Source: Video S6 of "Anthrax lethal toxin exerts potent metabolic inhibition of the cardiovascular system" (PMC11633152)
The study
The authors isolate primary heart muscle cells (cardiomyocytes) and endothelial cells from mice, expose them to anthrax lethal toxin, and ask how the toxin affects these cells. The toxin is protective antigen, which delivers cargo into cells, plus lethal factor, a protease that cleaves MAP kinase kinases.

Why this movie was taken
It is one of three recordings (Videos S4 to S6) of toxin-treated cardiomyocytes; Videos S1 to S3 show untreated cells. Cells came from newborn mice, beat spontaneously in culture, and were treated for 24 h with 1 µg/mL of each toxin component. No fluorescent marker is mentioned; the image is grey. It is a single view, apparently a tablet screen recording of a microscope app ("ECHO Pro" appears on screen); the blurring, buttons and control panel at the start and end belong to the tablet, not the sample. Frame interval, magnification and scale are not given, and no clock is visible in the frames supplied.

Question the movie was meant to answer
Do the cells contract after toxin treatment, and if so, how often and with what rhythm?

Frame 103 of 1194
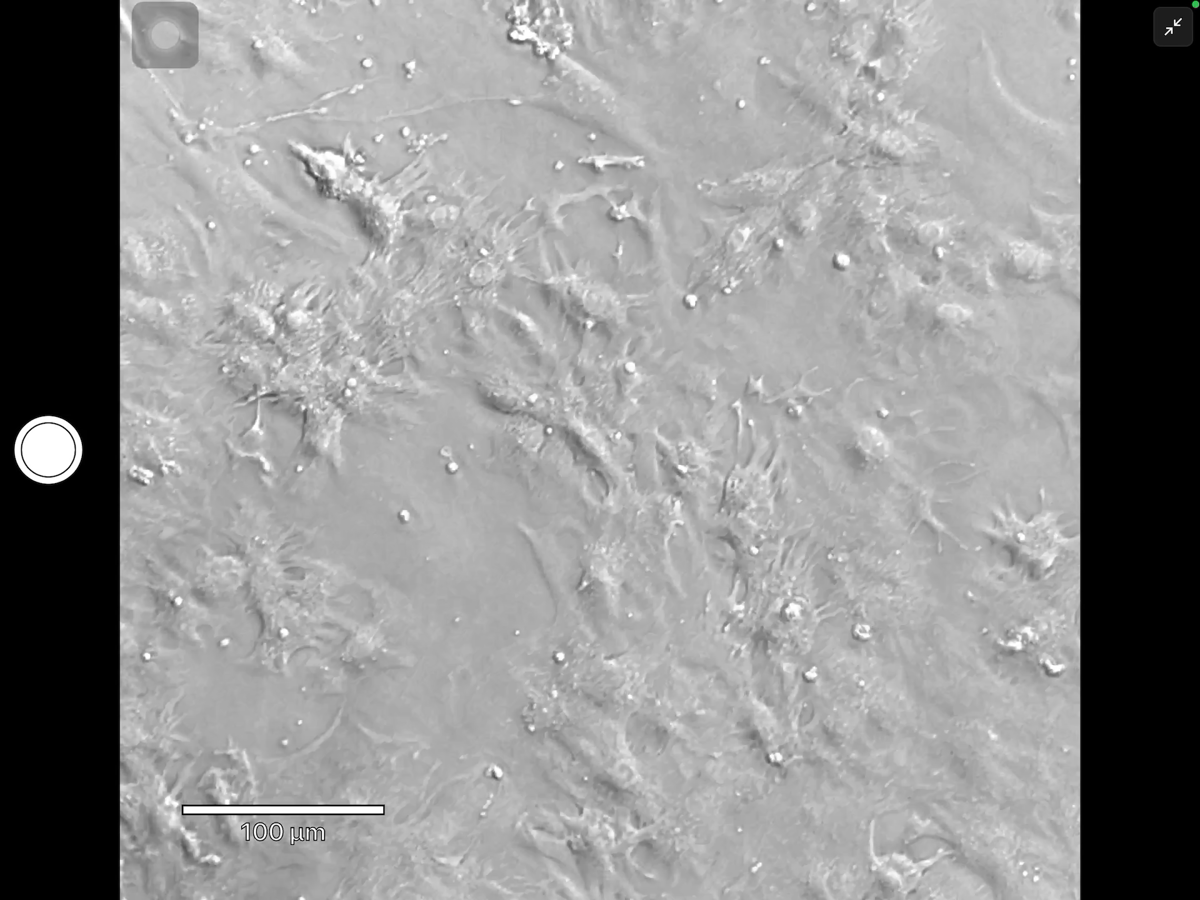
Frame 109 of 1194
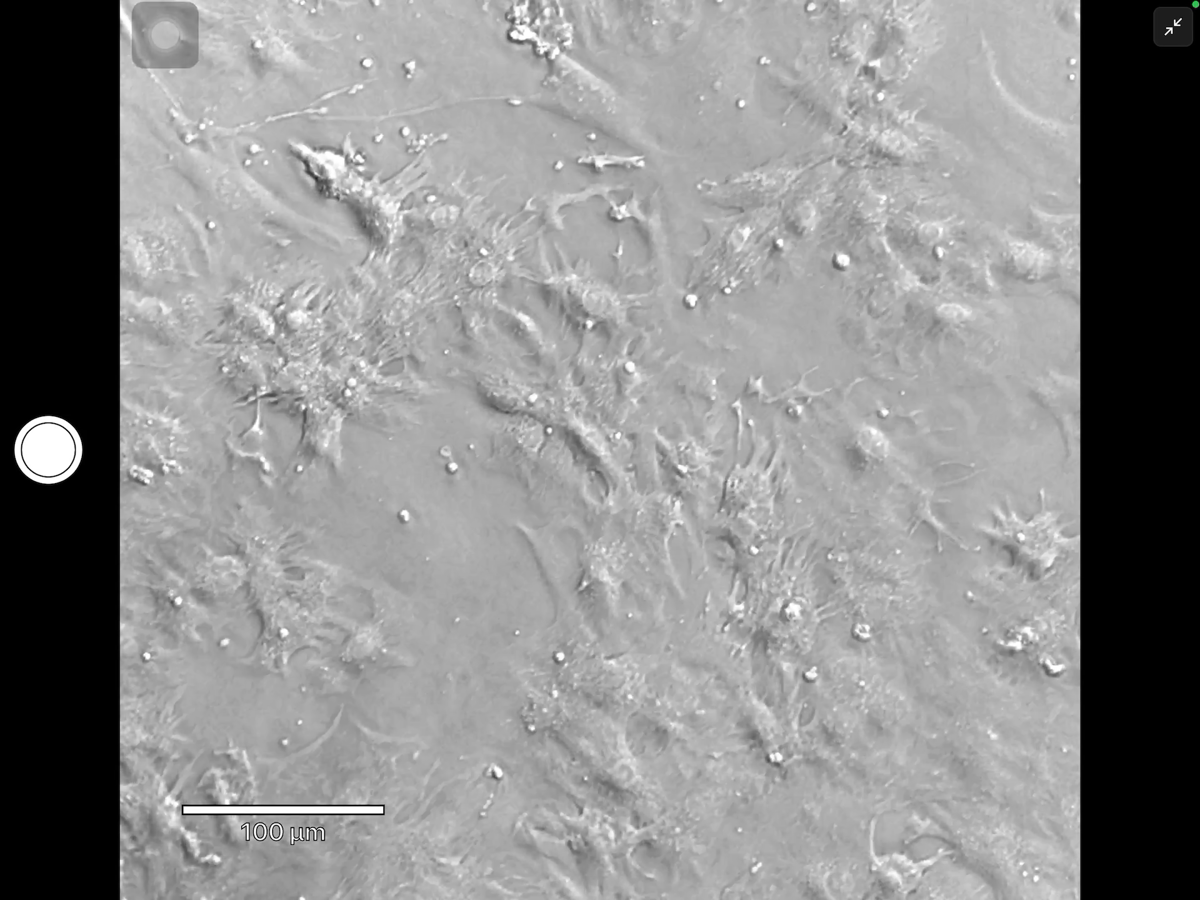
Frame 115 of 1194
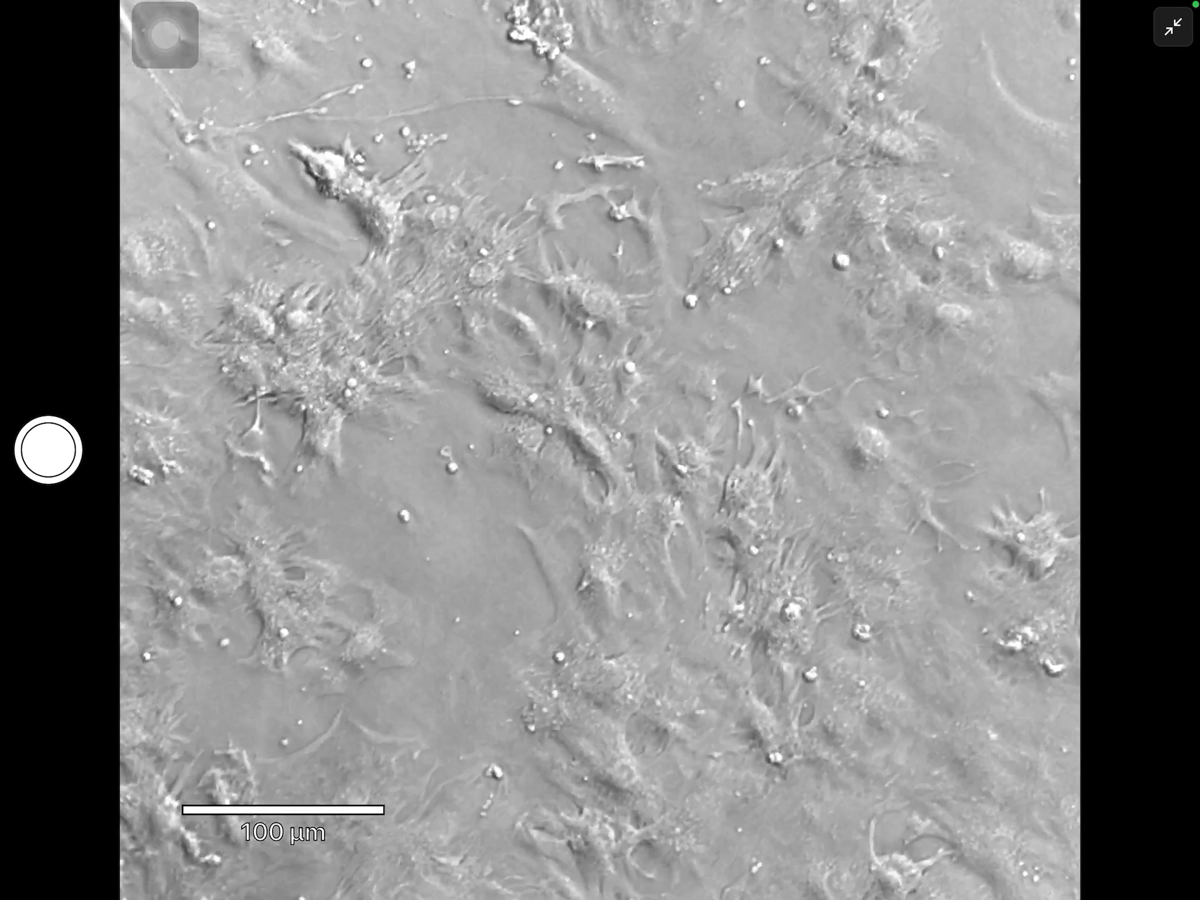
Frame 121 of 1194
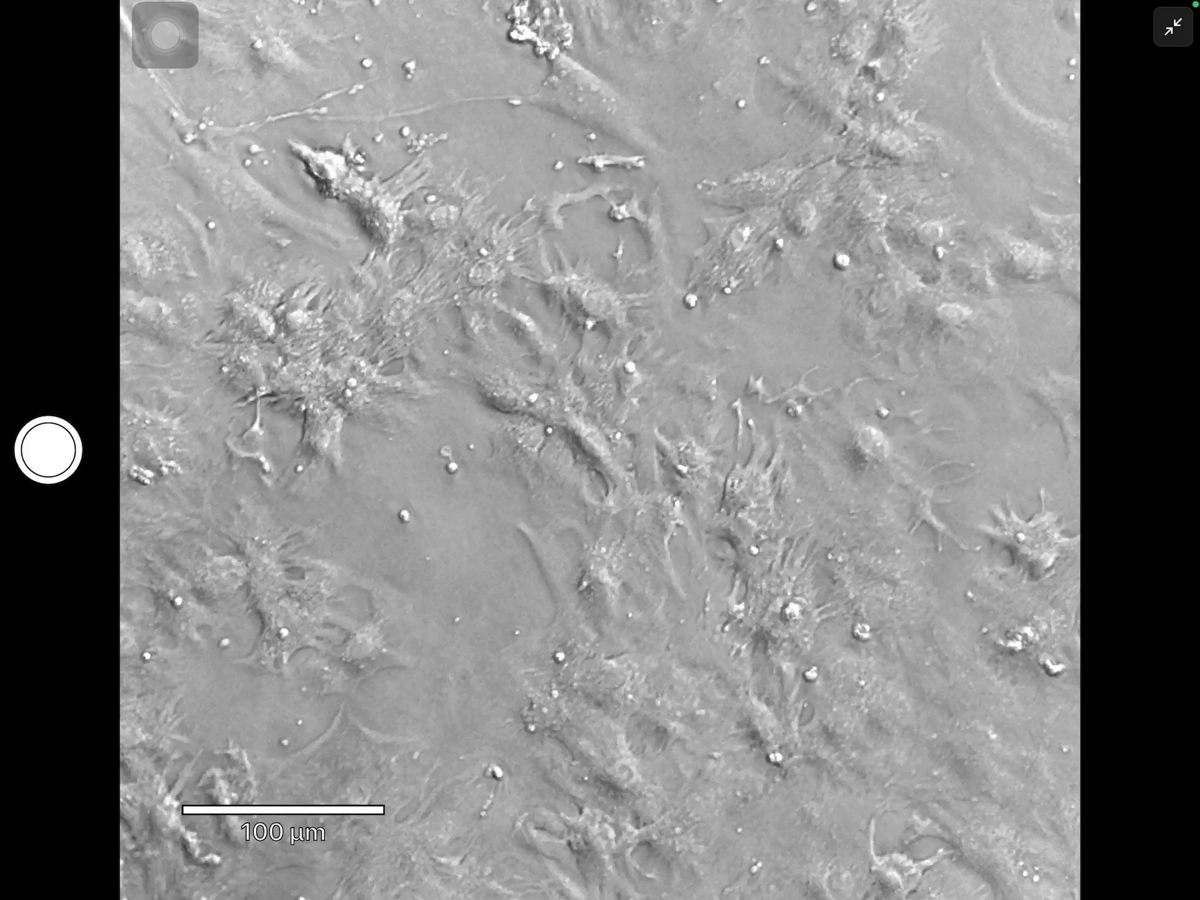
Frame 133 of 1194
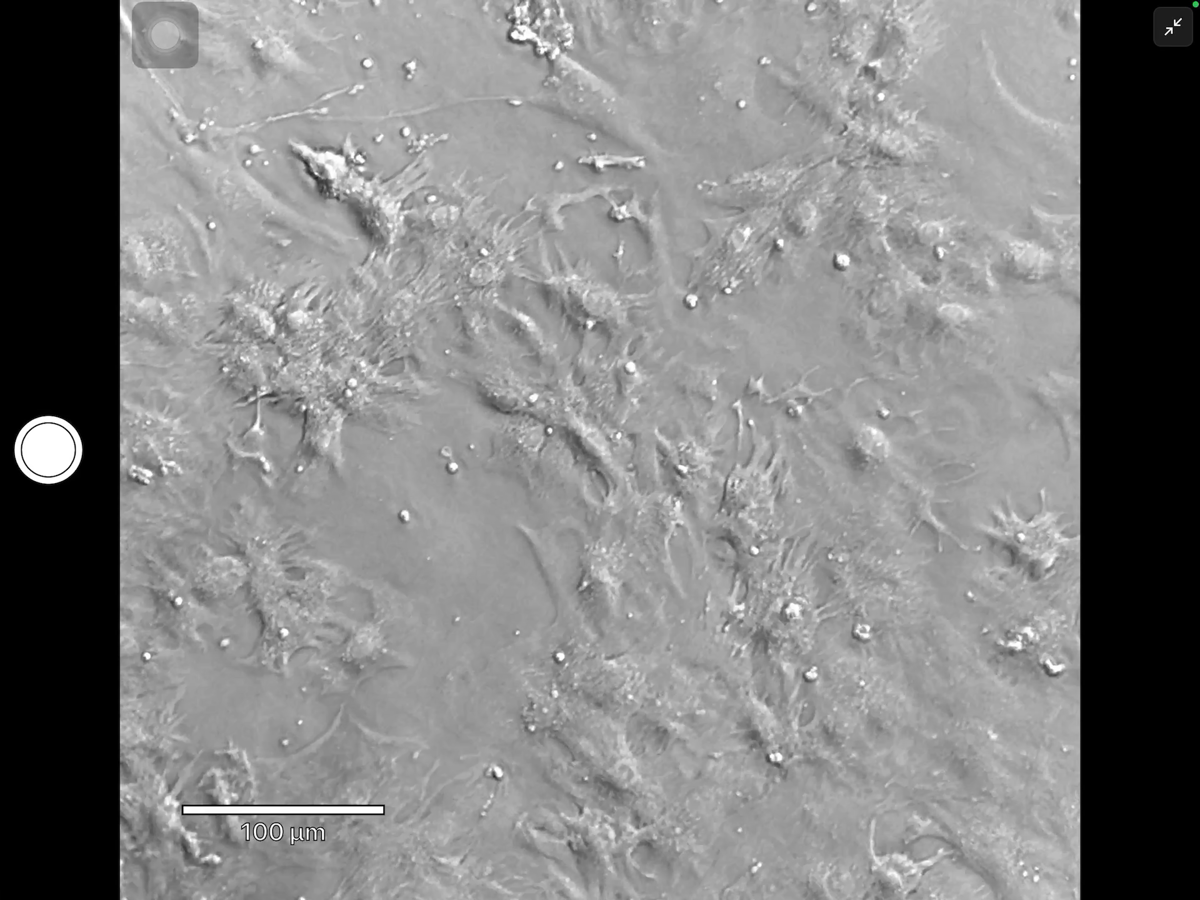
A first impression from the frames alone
The same groups can twitch in one cell without recruiting neighbours, yet beat together within two frames. Seen in frames (notes): more than thirty local contractions stay within patches of a few tens of micrometres, while later beats appear across the field within a frame or two in the same groups. Established knowledge: gap junctions carry depolarisation, but coupled neighbours also draw current away from a single active cell. Inference: coupling is probably present all along, and the local twitches are more likely calcium release that stays below the threshold for a spreading action potential than independent pacemaking by uncoupled cells. Alternatively, coupling could have changed during filming. The distinction bears directly on whether the toxin affects junctions or calcium stores.

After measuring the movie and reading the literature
Toxin-treated heart cells twitch alone, then beat together
In a dish of toxin-treated mouse heart cells, cell-sized patches twitch on their own while active neighbours stay almost still, yet the same patches join sudden field-wide beats, which fits calcium waves trapped inside cells that are still electrically connected, although calcium and voltage were not recorded.

The decisive measurements, calcium and voltage, do not exist for this movie, and untreated cultures beat too often to show whether they would twitch too. What follows is about movement, with mechanism inferred.

Heart muscle cells in a sheet normally beat together because gap junctions pass current between them. Here two kinds of movement occur in the same cells. Before the regular run there are 49 small contractions at 37 sites, each about 1,350 um2, roughly a cell, after removing 7 detections caused by screen overlays. In 42 of 45 testable twitches, contraction-capable tiles 45-90 um away stayed below half their shared-beat movement. Yet all 49 patches joined both isolated field-wide beats, at frames 381 and 463 (42 of 49 by a stricter criterion), mostly within one or two sampled frames. Six sites that twitched before frame 381 twitched again after it, before the run began near 531.

This answers the first reader's doubt. Lasting gain of coupling during filming does not predict twitches, shared beat, twitches, shared beat, twitches, run. Some coupling worked at each shared beat, though motion cannot say how strong it was.

Are the twitches calcium release or private action potentials? Onset within a patch was more spread in time than in shared beats at the same spot, in 21 of 24 events and 17 of 19 sites after correcting a suspect stretch of timing, and in 10 of 12 events outside it. That favours a wave crossing the cell. Three results count against the tidy version. Twitches were briefer than beats in 24 of 26 comparisons; estimated speeds (about 0.1-0.5 mm/s at an inferred 30 frames/s) partly exceed published waves; and twitching had already declined before the first shared beat, so I do not claim that beats reset calcium stores. Timing in frames 190-330 is unreliable because beats also stretch there in untreated movies.

The pattern repeats in S4: 17 of 21 twitch patches joined shared beats and 0 of 18 twitches recruited neighbours. S5 has twitches but no isolated field-wide beat to compare.

The paper reports only irregular, less frequent contraction and beats per minute; Figs 2, 3 and 6, the legends and Table S1 show nothing of this. The phenomenon is known: PMC6062622 imaged asynchronous calcium waves between beats that later synchronised into a propagated contraction. What is left is an undescribed instance in unpaced, toxin-treated neonatal mouse cells, useful mainly as a reason to test calcium stores and pacemaking as well as junctions.

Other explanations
1. Private action potentials in poorly coupled cells (12%). For: irregular, cell-sized, brief (shorter than beats in 24 of 26). Against: 49 of 49 patches join both field-wide beats; onset more spread than in shared beats in 21 of 24. Not excluded without voltage.
2. Coupling rose during filming (4%). Against: shared beats at 381 and 463 precede the run and 6 sites twitch again between or after them; coupling would have to rise and fall repeatedly.
3. Reduced but working coupling: cells can be driven as a group but cannot drive others (12%). Motion cannot measure the degree of coupling; fully open, and overlaps with the best explanation.
4. Recording or compression artefact (under 2% for the finding). For: 7 of 56 detections were beside overlays and were removed. Against: paired contraction signs, still background, repeat in S4. The uneven time base distorts speed and duration, not location.

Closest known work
PMC6062622 (opened), nearest: rat trabeculae with isoproterenol and caffeine; asynchronous calcium waves in some cells between stimulated beats, later synchronising and triggering a propagated contraction; neighbours discussed as a sink. Same: cell-limited release coexisting with tissue-wide beats. Differs: adult rat tissue, drugs, paced, calcium measured. Left as new: the same alternation by movement alone in unpaced, toxin-treated neonatal mouse cells.
PMC9842683 (opened): saponin-treated rat hearts, calcium waves at 118-186 um/s with asynchronous contraction, not reaching neighbours. Differs: cells unresponsive to stimulation; here they join shared beats.
PMC3338611 (opened): confluent neonatal rat cells oscillate together, isolated cells do not; 2-APB desynchronised monolayers. No alternation in the passages read.
PMC2954163 (opened): lethal toxin on adult mouse myocytes, smaller and slower calcium transients, lower SERCA2a in vitro; nothing on spontaneous waves or coupling in the passages returned.
PMC13351706 (abstract only): model of source-sink mismatch suppressing calcium-driven depolarisation.

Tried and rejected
Whole-field frame difference: dominated by compression noise. First count of 56 twitches: 7 removed as overlay artefacts, including all 5 that had seemed not to join shared beats. First onset comparison: only 3 pairs; a second gave 19 of 24 but included a third beat whose baseline overlapped a twitch at three sites; the final one uses two beats and a timing correction. 'Shared beats reset the stores': withdrawn, since the rate fell before 381. Longer twitches as a sign of slow calcium waves: came out the other way, 24 of 26 briefer. Toxin specificity: not testable.

